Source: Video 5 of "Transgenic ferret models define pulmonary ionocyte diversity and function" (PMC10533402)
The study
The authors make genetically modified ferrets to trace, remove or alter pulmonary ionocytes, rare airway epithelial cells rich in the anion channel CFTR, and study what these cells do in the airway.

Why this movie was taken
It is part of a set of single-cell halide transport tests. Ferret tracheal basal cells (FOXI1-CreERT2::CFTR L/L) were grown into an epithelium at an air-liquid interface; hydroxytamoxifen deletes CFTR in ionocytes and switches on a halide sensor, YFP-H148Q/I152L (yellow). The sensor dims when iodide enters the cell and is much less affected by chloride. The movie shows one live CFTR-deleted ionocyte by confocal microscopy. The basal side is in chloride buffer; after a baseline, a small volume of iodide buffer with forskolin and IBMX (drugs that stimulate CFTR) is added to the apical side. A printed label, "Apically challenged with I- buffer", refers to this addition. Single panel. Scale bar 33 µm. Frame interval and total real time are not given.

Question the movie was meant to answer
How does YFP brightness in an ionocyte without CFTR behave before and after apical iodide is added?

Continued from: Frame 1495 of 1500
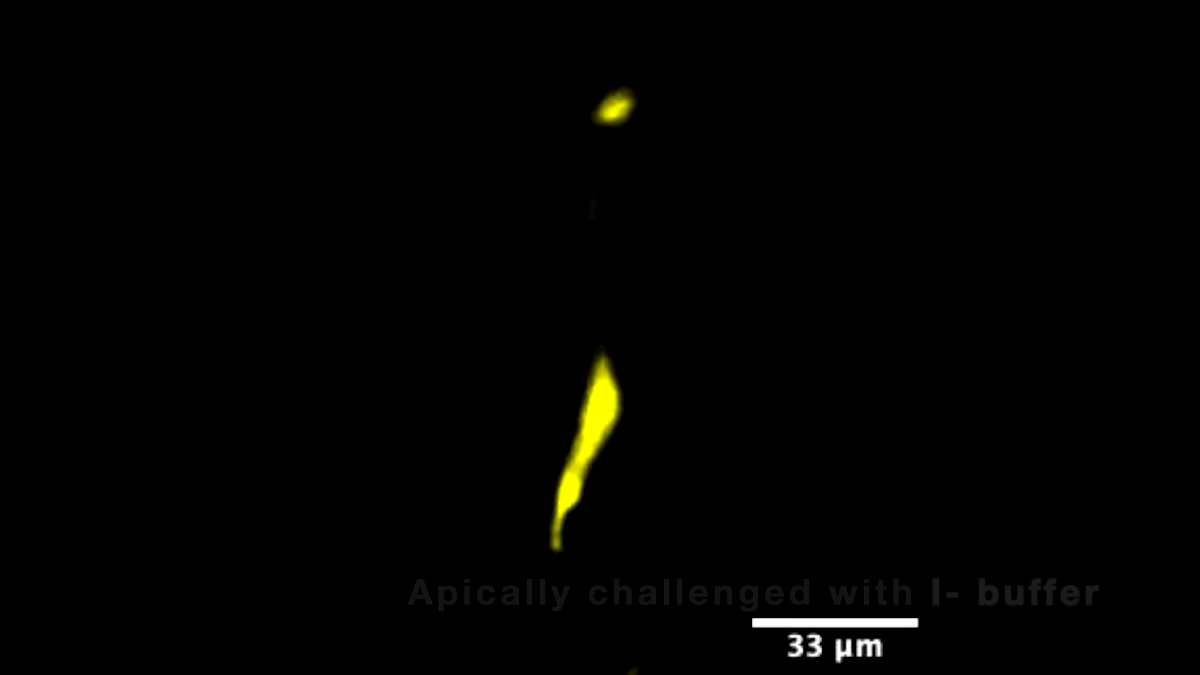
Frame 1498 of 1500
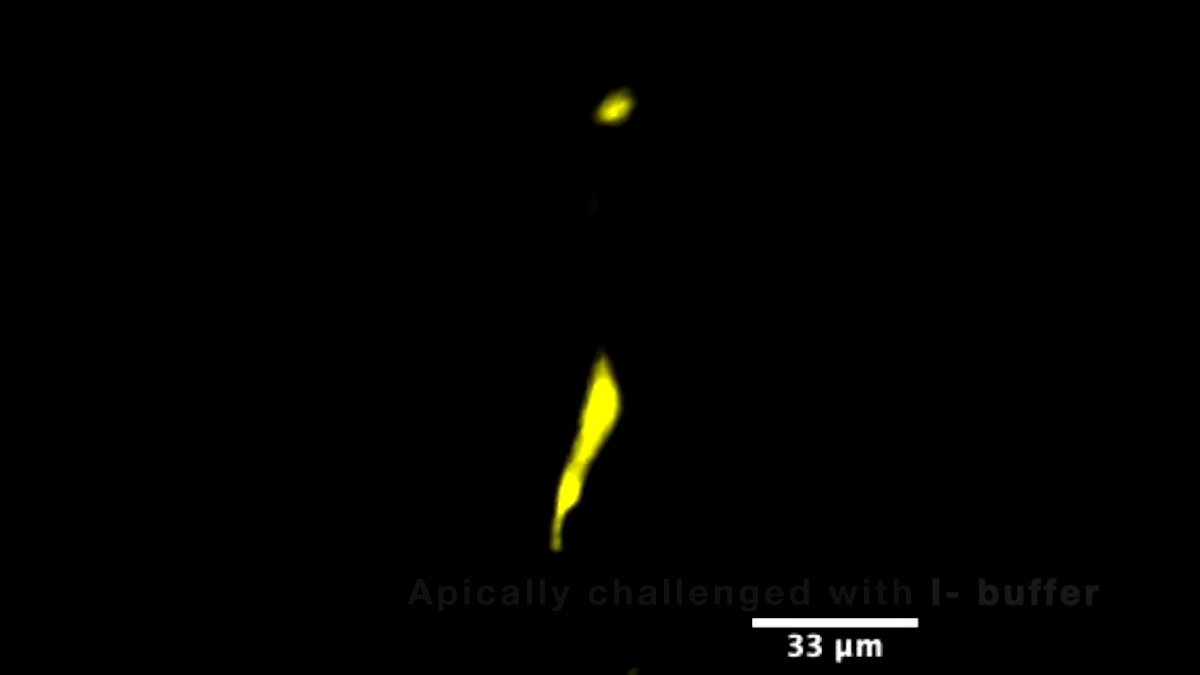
The CFTR-deleted ionocyte does not visibly change over these last three frames. Its sensor signal in the short process, the waist and the distant swelling differs only within flicker, and its outline holds, so cytosolic iodide shows no late rise as the movie closes.

So few frames add almost nothing to the plateau already described, and they cannot tell very slow entry from entry balanced by exit. The answer for this cell stays qualitative: its YFP was bright and steady in chloride, dropped briefly by about 10% at a jolt that was probably the addition, recovered most of that, and then stayed bright, with one end fading as the other brightened. That fits an ionocyte without its main cAMP-stimulated halide route, but one cell does not by itself prove that CFTR loss is the reason.

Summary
A pulmonary ionocyte normally lets halide cross its apical membrane through CFTR, which cAMP-dependent phosphorylation opens. In this CFTR-deleted cell, YFP-H148Q/I152L reports iodide reaching the cytosol by dimming. Real times are not given, so frames serve as times. From frame 1 to 625 the cell rests in chloride buffer without a cell-wide loss; only its tapered neck brightens slowly, by about 30%, probably through focus drift. Between 625 and 628 the narrow half of the body and the short process dim abruptly, the thin process brightens and shifts with the swelling, and displayed signal falls by about 10%. Most of this returns by 700. From then on the two ends diverge: the thin process almost vanishes by 1174 and the neck and distant swelling dim, while the short process ends about a third, and the narrow half about 40%, brighter than before the jolt. Both trends largely level off by 1363. Iodide and bleaching cannot brighten the sensor, so tilt or settling through the optical section is the likeliest cause. Little iodide appears to accumulate, as expected without the main cAMP-stimulated apical halide route.

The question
Before the challenge, YFP is bright and steady. After it, the cell shows no rapid, cell-wide quenching: displayed whole-cell signal ends about 4% below its level just before the jolt and within about 1% of frame 1. The challenge label appears from about 841, but the addition was probably the jolt at 628. In the companion movies of wild-type ionocytes, a similar jolt also precedes the label. With iodide (Supplementary Video 3), the wild-type cell then dims everywhere to about a quarter of its starting signal; with chloride (Supplementary Video 4), it drops by about a tenth, partly recovers and ends about 15% down. The CFTR-deleted cell resembles the chloride control. Saturation hides modest loss in its body, these are single cells, and this cell's own sensor is never shown to quench.

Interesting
First, a thin, beaded process of about 45 µm appears to join the body to a bright swelling (clearest in frame 1). It could let an ionocyte contact distant cells or another surface. I am confident of the process but unsure that the swelling belongs to the same cell. Three-dimensional imaging with membrane and apical markers, plus photobleaching one end to see whether sensor exchanges, would test this.

Second, after 628 the thin process loses over 95% of its signal while the short process brightens. Tilt is likeliest, but local entry favoured by high surface-to-volume ratio could add to the loss. Repeated z-stacks with a halide-insensitive fluorophore and a chloride-only addition to the same cell would separate these.

Third, a dimmer waist between the wide and narrow parts of the body appears at 628 and persists, less marked after about 1000. It could be a true narrowing, a sensor-poor organelle or tilt; its sudden onset with the jolt makes tilt likeliest. Unsaturated z-stacks with nuclear and membrane dyes, before and after challenge, would distinguish them.

